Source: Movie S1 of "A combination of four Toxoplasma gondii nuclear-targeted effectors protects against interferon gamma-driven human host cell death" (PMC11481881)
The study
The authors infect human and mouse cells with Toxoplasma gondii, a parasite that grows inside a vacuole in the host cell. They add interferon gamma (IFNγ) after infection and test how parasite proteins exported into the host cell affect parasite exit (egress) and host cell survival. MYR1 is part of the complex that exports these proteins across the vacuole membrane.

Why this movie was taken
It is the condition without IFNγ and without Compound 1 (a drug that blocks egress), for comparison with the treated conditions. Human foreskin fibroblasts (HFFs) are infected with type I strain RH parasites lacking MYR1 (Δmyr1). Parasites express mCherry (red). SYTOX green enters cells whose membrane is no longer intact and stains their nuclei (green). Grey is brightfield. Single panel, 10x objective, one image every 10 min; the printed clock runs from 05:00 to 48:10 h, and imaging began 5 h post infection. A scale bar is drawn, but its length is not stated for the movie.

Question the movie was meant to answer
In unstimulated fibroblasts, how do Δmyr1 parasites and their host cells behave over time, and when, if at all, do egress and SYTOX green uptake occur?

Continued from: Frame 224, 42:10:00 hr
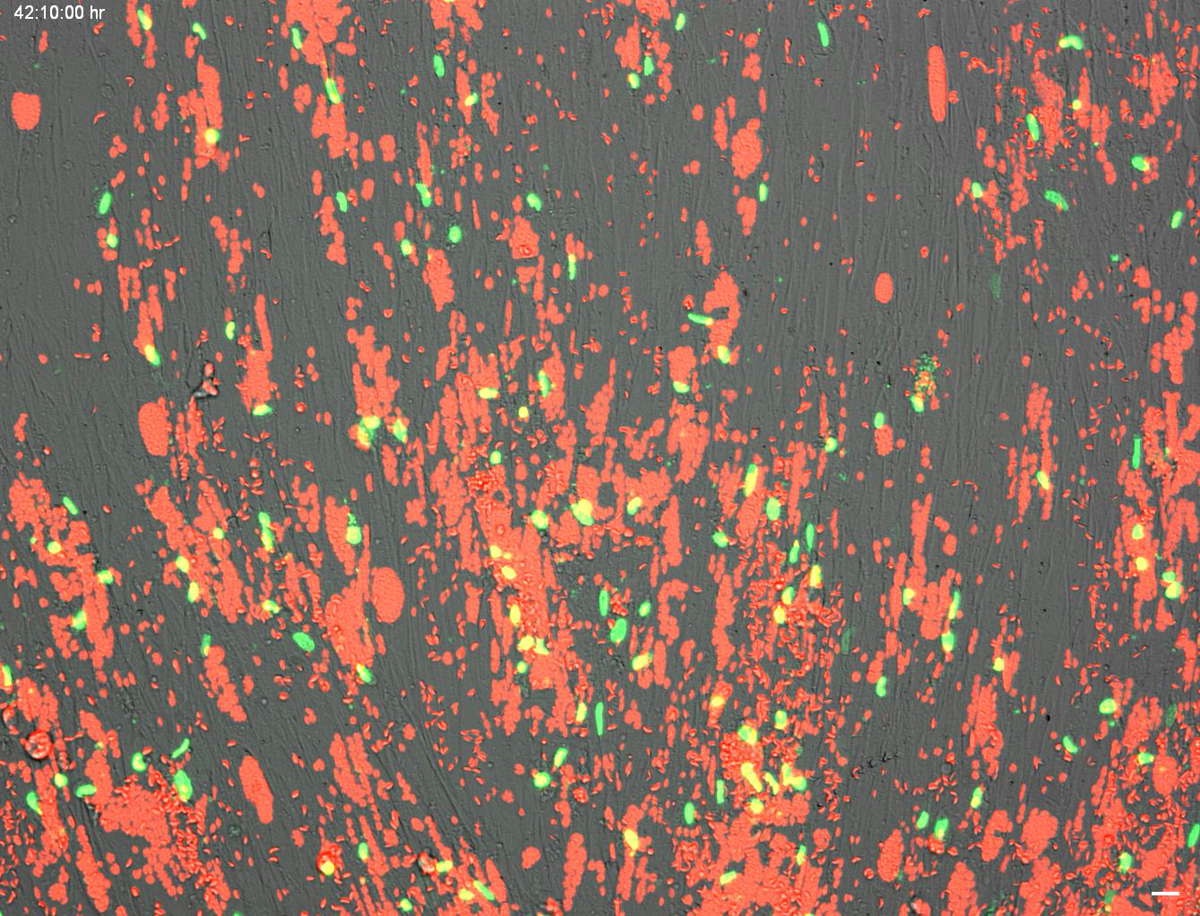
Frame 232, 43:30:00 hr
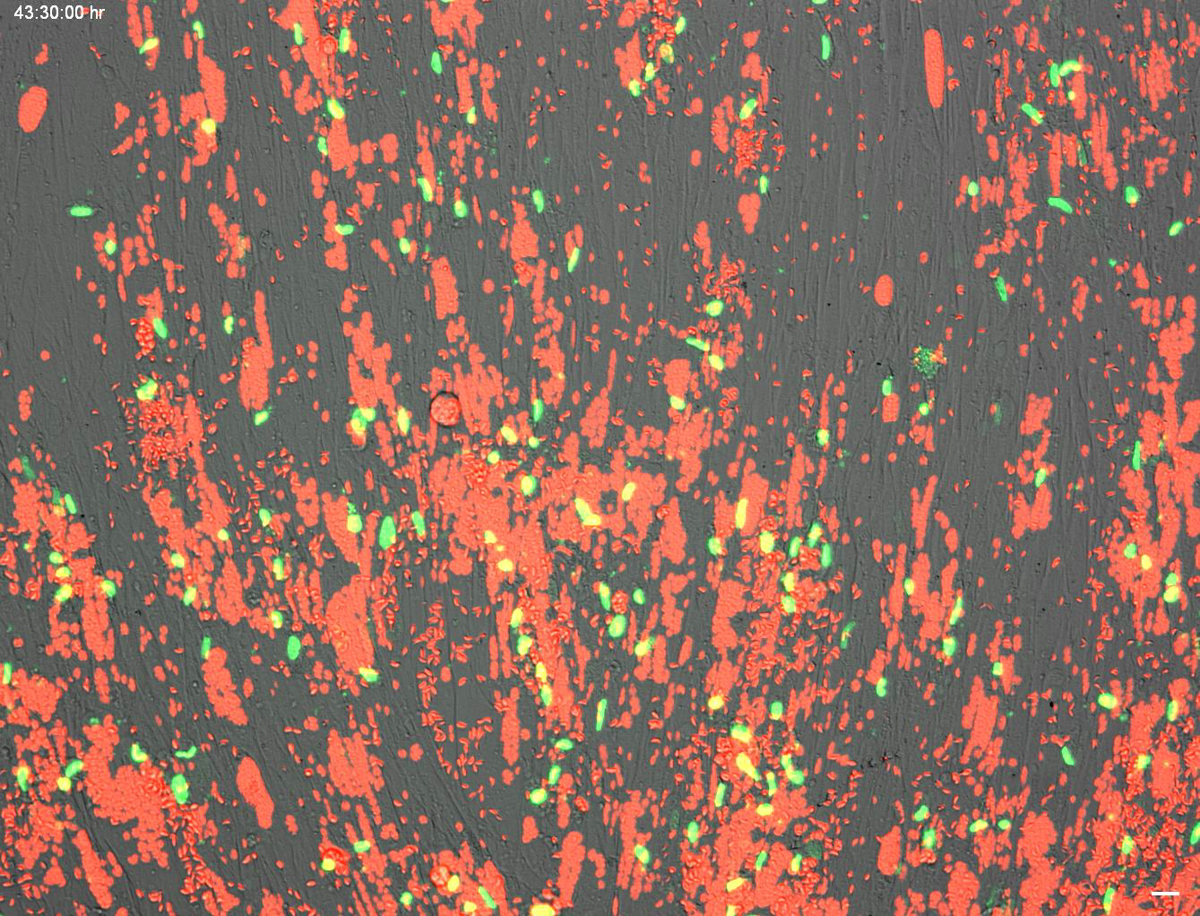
Egress picks up again among the laggard Δmyr1 vacuoles, so my "slackened" at 42:10 was premature. The smooth vacuole between the left-hand survivor and mid-field scatters by 42:20 beside a SYTOX-positive nucleus that is still speckled and faint, and brightens by 42:40 as more dye binds its DNA. The surviving member of the left-hand pair loosens into distinct parasites at 42:30, soon after the fibroblast beside it collapsed, and a nucleus just above it stains over the next twenty minutes; a shared or failing host could have prompted exit. A lobed vacuole above centre also disperses by 42:40, and another near the upper edge by 43:20, each with a stained nucleus.

Brief host collapse recurs: one fibroblast right of centre balls up around its parasites at 42:20 and is gone by 42:40, and another in mid-field has rounded by 43:30 while excluding the dye.

The SYTOX-positive parasite cluster has lost most of its mCherry again, which fits dead parasites, with the mCherry seen at 42:10 belonging to survivors or visitors that moved off. Three smooth vacuoles at the upper left, upper right and right of centre remain closed, so maturation stays uneven.

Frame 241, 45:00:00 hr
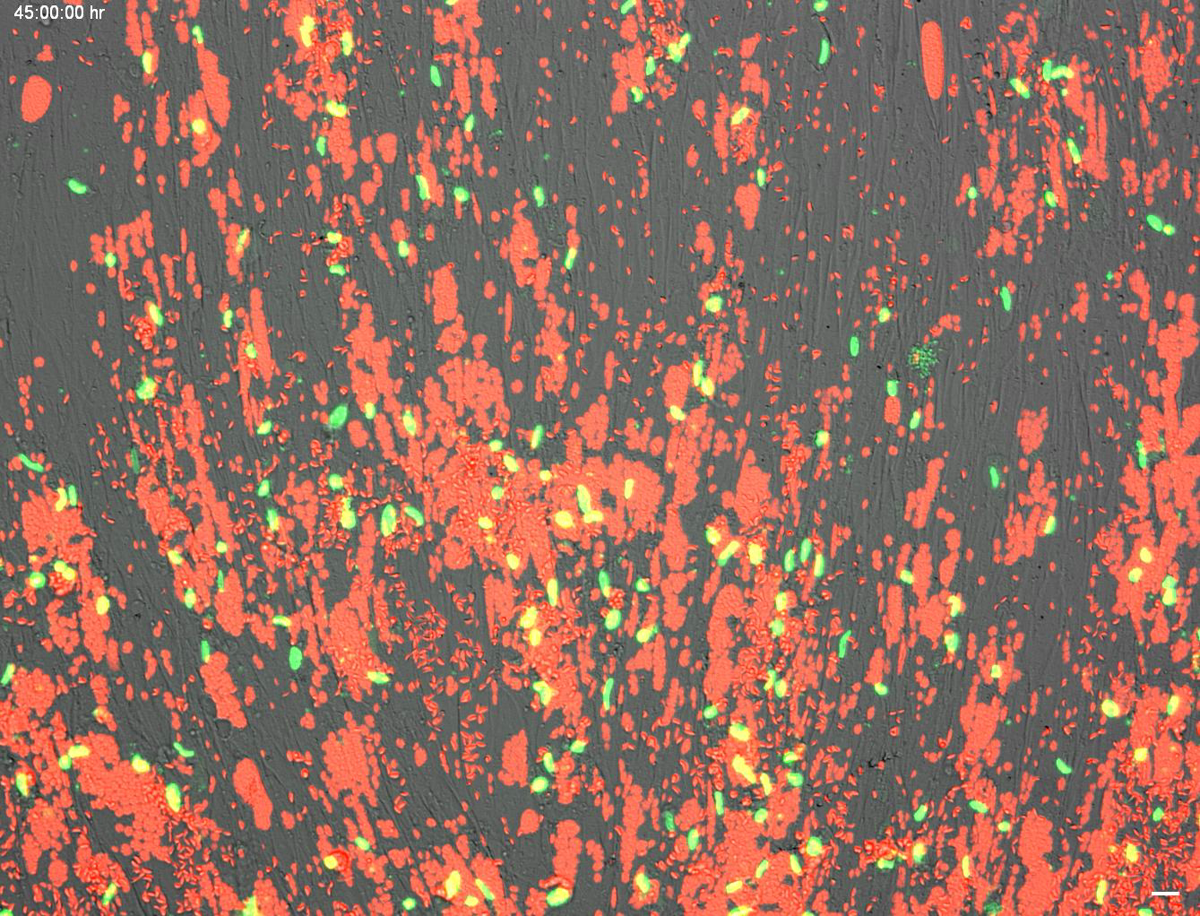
The late Δmyr1 vacuoles keep opening, and escapees reoccupy the sheet almost as fast. Of the three smooth laggards, the one right of centre is intact at 43:50 and has scattered by 44:00, when a nucleus among its parasites is already faintly SYTOX-positive; it is bright by 44:10. Exit and membrane rupture there fall within the same ten minutes and cannot be ordered. The upper-left and upper-right vacuoles stay closed, so age alone does not set their timing.

Host collapse remains brief. The rounded mid-field fibroblast is gone by 44:00, while others ball up at upper right by 44:00 and lower left by 44:20; parasites disperse from the latter by about 44:30.

Lobed, packed groups now break up too, in the lower right and, by 44:40, around stained nuclei in mid-field. Some probably descend from earlier escapees, which would make this second-cycle egress, but crowding hides lineage. Conversely, a loose swarm at left packs into smoother groups by about 44:00, consistent with rapid reinvasion. The SYTOX-positive parasite cluster stays stained, supporting death.

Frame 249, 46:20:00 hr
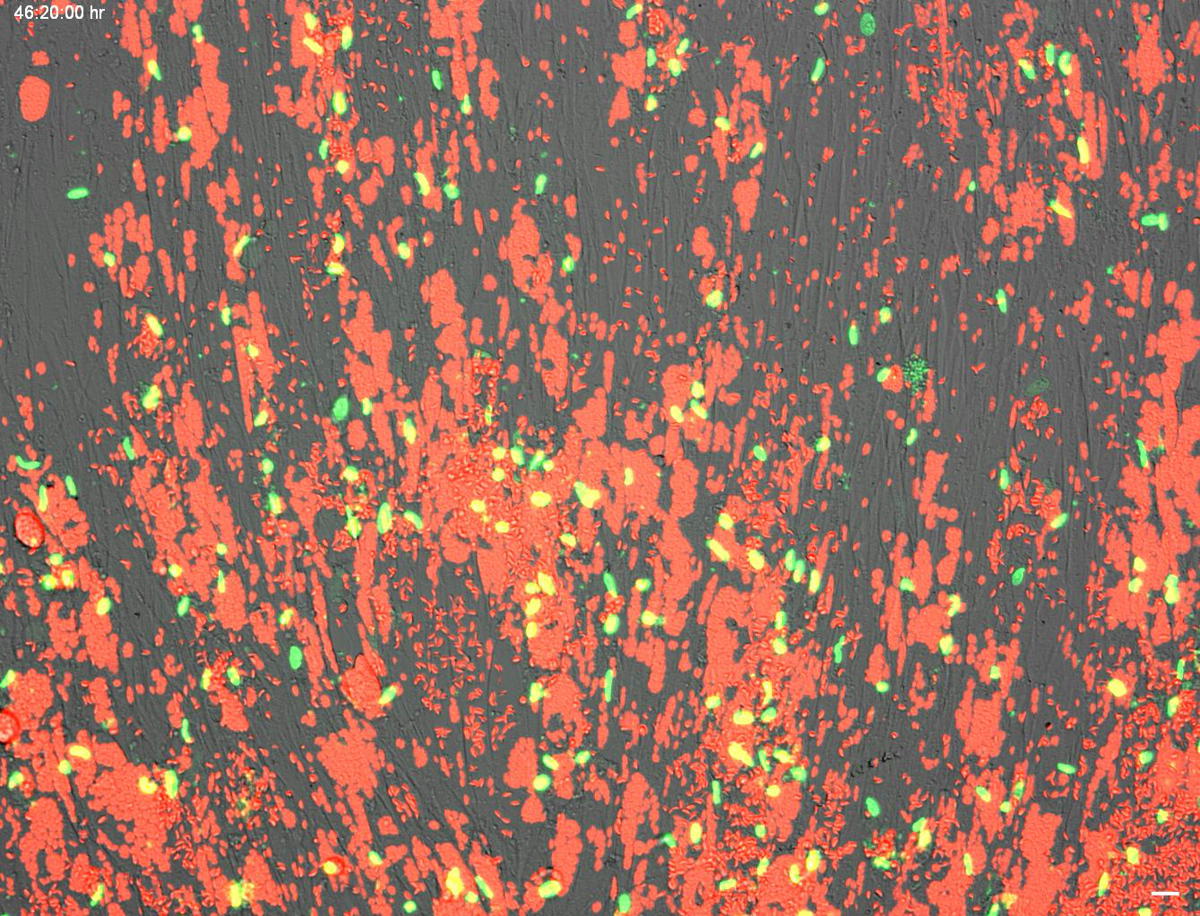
Δmyr1 egress continues even among the slowest vacuoles. The smooth upper-right laggard disperses by 45:10, while the nearest new SYTOX-positive nucleus, slightly to its left, is first faintly visible at about 45:30 and brightens slowly until about 46:10. If that nucleus belonged to its host, exit preceded detectable leakage by about twenty minutes. A packed group right of mid-field loosens by 45:20 with a nucleus just beginning to stain, and has scattered around it by 45:30, so the order there is unresolved.

Several more groups open between 46:10 and 46:20: a smooth lower-left vacuole, one to the right, and one above mid-field. Only faint or speckled SYTOX lies near them, which fits exit just before or during host leakage. Their wide separation argues against one spreading trigger.

Hosts at the left edge and one left of centre contract around their parasites, again before clear new staining. The loose swarm below mid-field stays largely separate, so reinvasion is not uniformly fast. The upper-left laggard remains closed.

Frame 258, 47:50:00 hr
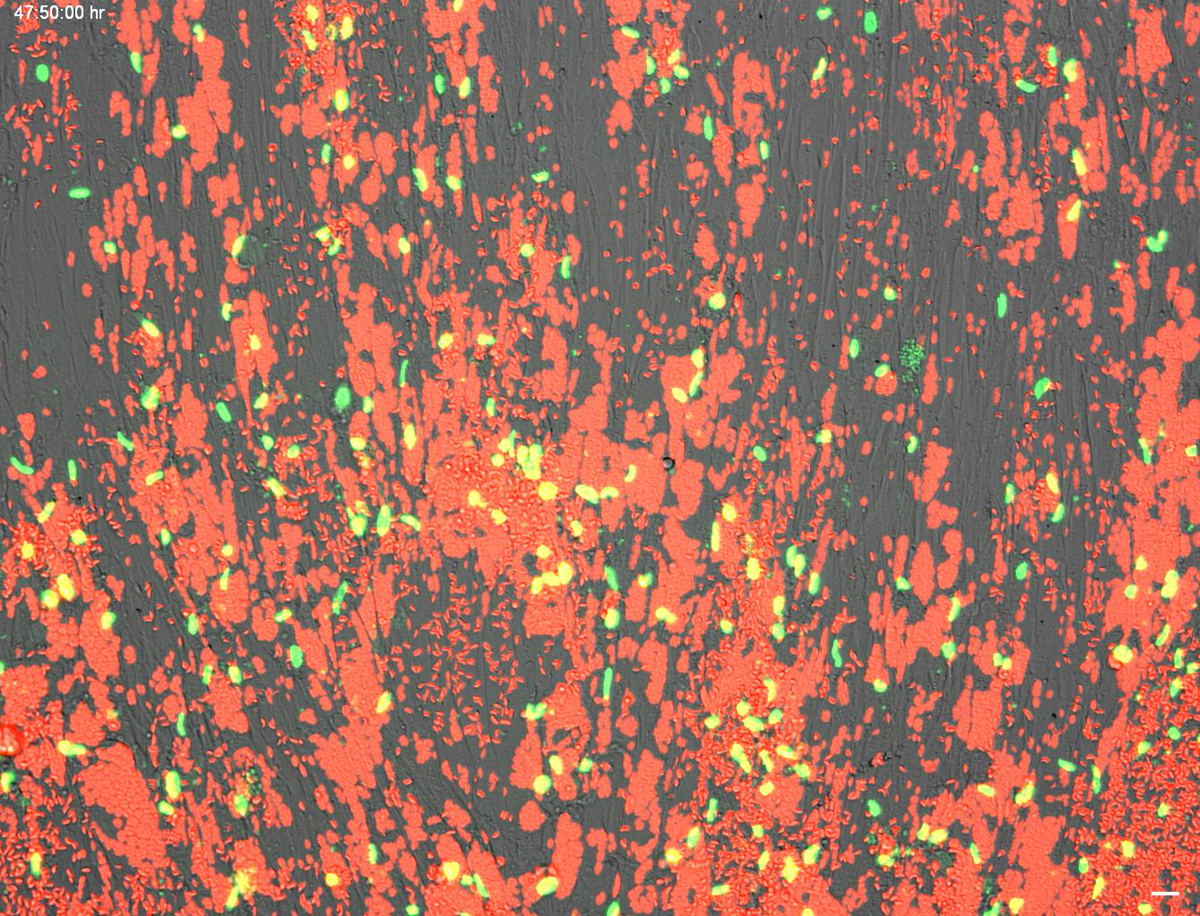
Δmyr1 egress now reaches the last of the smooth laggards: the upper-left vacuole is still closed at 47:20 and has scattered by 47:30, already around a brightly SYTOX-positive nucleus, so the order there is unresolved. At the left edge, the upper contracted fibroblast releases its parasites by 46:40, and a nucleus among them becomes clearly stained by 46:50. Collapse, exit and detectable leakage thus follow within about half an hour, while the vacuole beside it opens only by about 47:40.

The contracted host left of centre corrects my view that collapse leads promptly to exit. By 46:40 it flattens, and its parasites remain packed through 47:50, so some contractions may reverse or stall. A stained nucleus lies alongside; it has been stained since about 37:10, so it is probably the remains of an earlier host.

Right of centre, a faint nucleus among small parasite groups brightens and shrinks over about an hour, consistent with slow membrane failure and nuclear condensation. The loose swarms below mid-field and at lower right remain largely separate; with more hosts lost, escapees may be running short of intact cells.

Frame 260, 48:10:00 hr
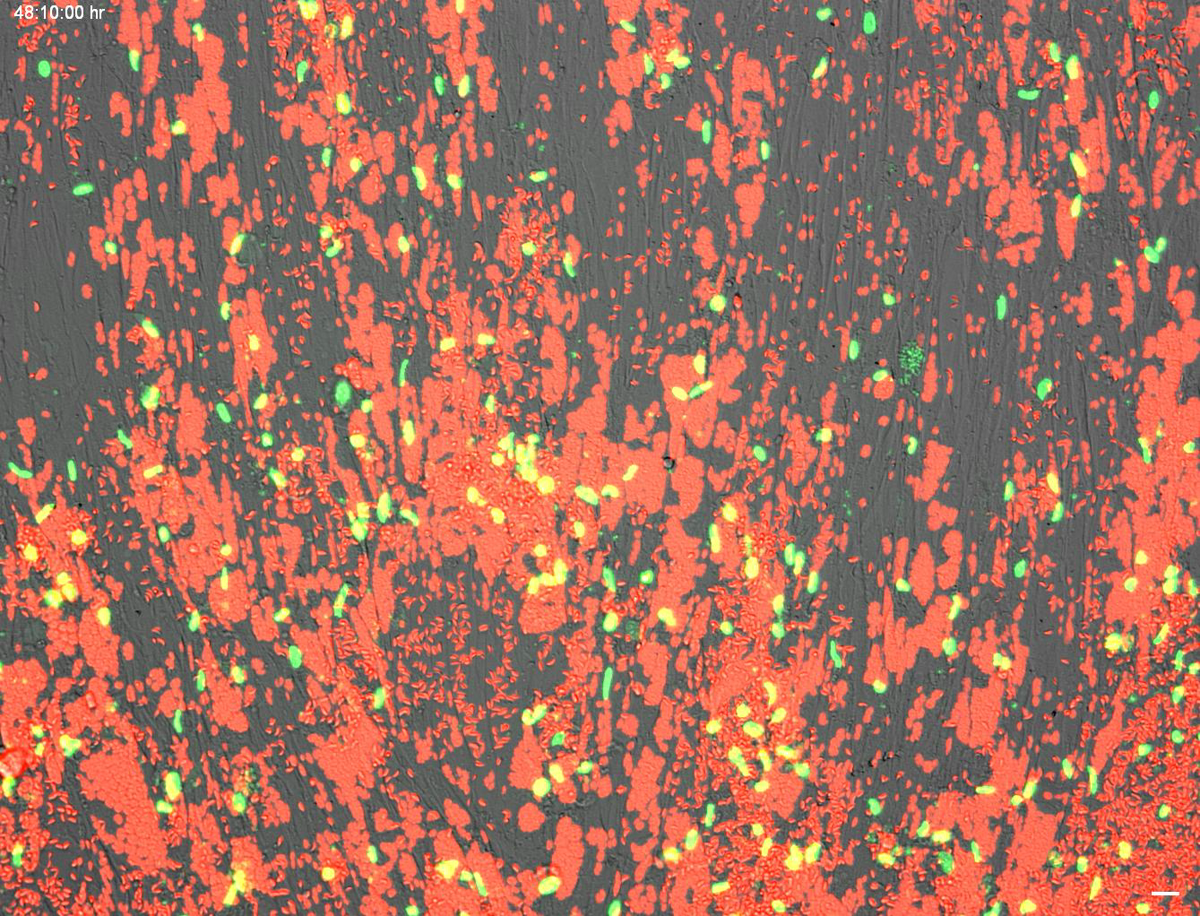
Δmyr1 egress continues to the end of the movie. A packed group left of centre breaks into separate parasites by 48:00 and spreads by 48:10. The SYTOX-positive nucleus at its margin does not date this exit: it has been stained, with steady brightness, since about 37:10, so it is probably the corpse of a host that lysed in the first wave and was overgrown by later parasites. Any nucleus of the present host has not clearly stained by 48:10, so the order of exit and membrane failure there is open. The large group just below stays mostly packed, loosening only where it meets the escapees.

At the left edge, the tightly rounded fibroblast has collapsed into an irregular body by 48:00, with fresh SYTOX specks beside it. A new nucleus near the upper right also stains by 48:00, consistent with continued scattered host loss.

Overall, without IFNγ, Δmyr1 parasites grow, exit from about 20 h onward and probably reinvade. Most SYTOX uptake accompanies or follows exit, yet many vacuoles remain closed in dye-excluding hosts at 48 h.

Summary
Toxoplasma multiplies in a vacuole inside the fibroblast, exits, and its motile offspring can invade new hosts. At 5 h the Δmyr1 parasites are small, scattered mCherry foci in an intact sheet. To about 20 h most foci enlarge while their number stays similar, as expected of daughters packed in one vacuole, and the hosts exclude SYTOX. The first release, at 20:40, scatters parasites around a nucleus just becoming stained. Isolated exits follow from 24:40 to 29:10, and from about 30:40 they become a broad, unsynchronised wave. SYTOX-positive nuclei rise from about thirty-five at 33:10 to about sixty at 35:40 and about two hundred by 48:10. Many escapees settle and enlarge into lobed files, probably after reinvading, and some of these groups later disperse again. The last smooth first-round vacuole I followed opens at 47:30. By 48:10 parasites fill much of the lower sheet, amid many leaky hosts and some still intact.

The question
The movie answers the timing clearly for this field. Without IFNγ, Δmyr1 parasites grow, exit from about 20 h (20:50 frame) and mostly after 31 h (35:40, 42:10 and 48:10 frames). New host-nucleus SYTOX uptake becomes clear with the first release and mostly accompanies exit or follows it within ten to twenty minutes. Some hosts contract or leak first, and some stained nuclei lie away from any large vacuole.

It answers mechanism only partly. At 10x, entry, vacuole rupture and the owner of a nucleus are not visible, and crowding hides lineage after about 40 h. With no wild-type or IFNγ-treated cells here, it cannot show what MYR1 or IFNγ changes.

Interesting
1. Some hosts contract around packed parasites before SYTOX enters (33:30 to 34:20; 37:50 to 38:10), and one later flattens (46:40). In two of them the nucleus begins to stain while the parasites are still packed (31:50 and 34:10), so leakage can precede exit. This could reflect early vacuole rupture or host ion imbalance. I am fairly sure of the order, unsure of the cause. Test with vacuole-membrane and host-calcium reporters, with and without Compound 1.

2. Vacuoles of similar size, even neighbours, open many hours apart, the extremes being 20:40 and 47:30. Vacuole-intrinsic signals or host state could set the timing. The spread is clear, though undetected extra infections or late invasions may add to it. Test by tracking singly infected cells with a parasite calcium reporter.

3. In one host, mCherry spreads smoothly through a fibroblast-shaped spindle at 40:20, and ten minutes later many of its parasites are SYTOX-positive specks that persist to 48:10. Parasites probably broke open inside a still-sealed host, without added IFNγ. Confidence in parasite death is fairly high, in its cause low; some mCherry-positive parasites survived nearby. Test at higher magnification with vacuole-membrane and parasite nuclear markers, and count such deaths in wild type and Δmyr1.

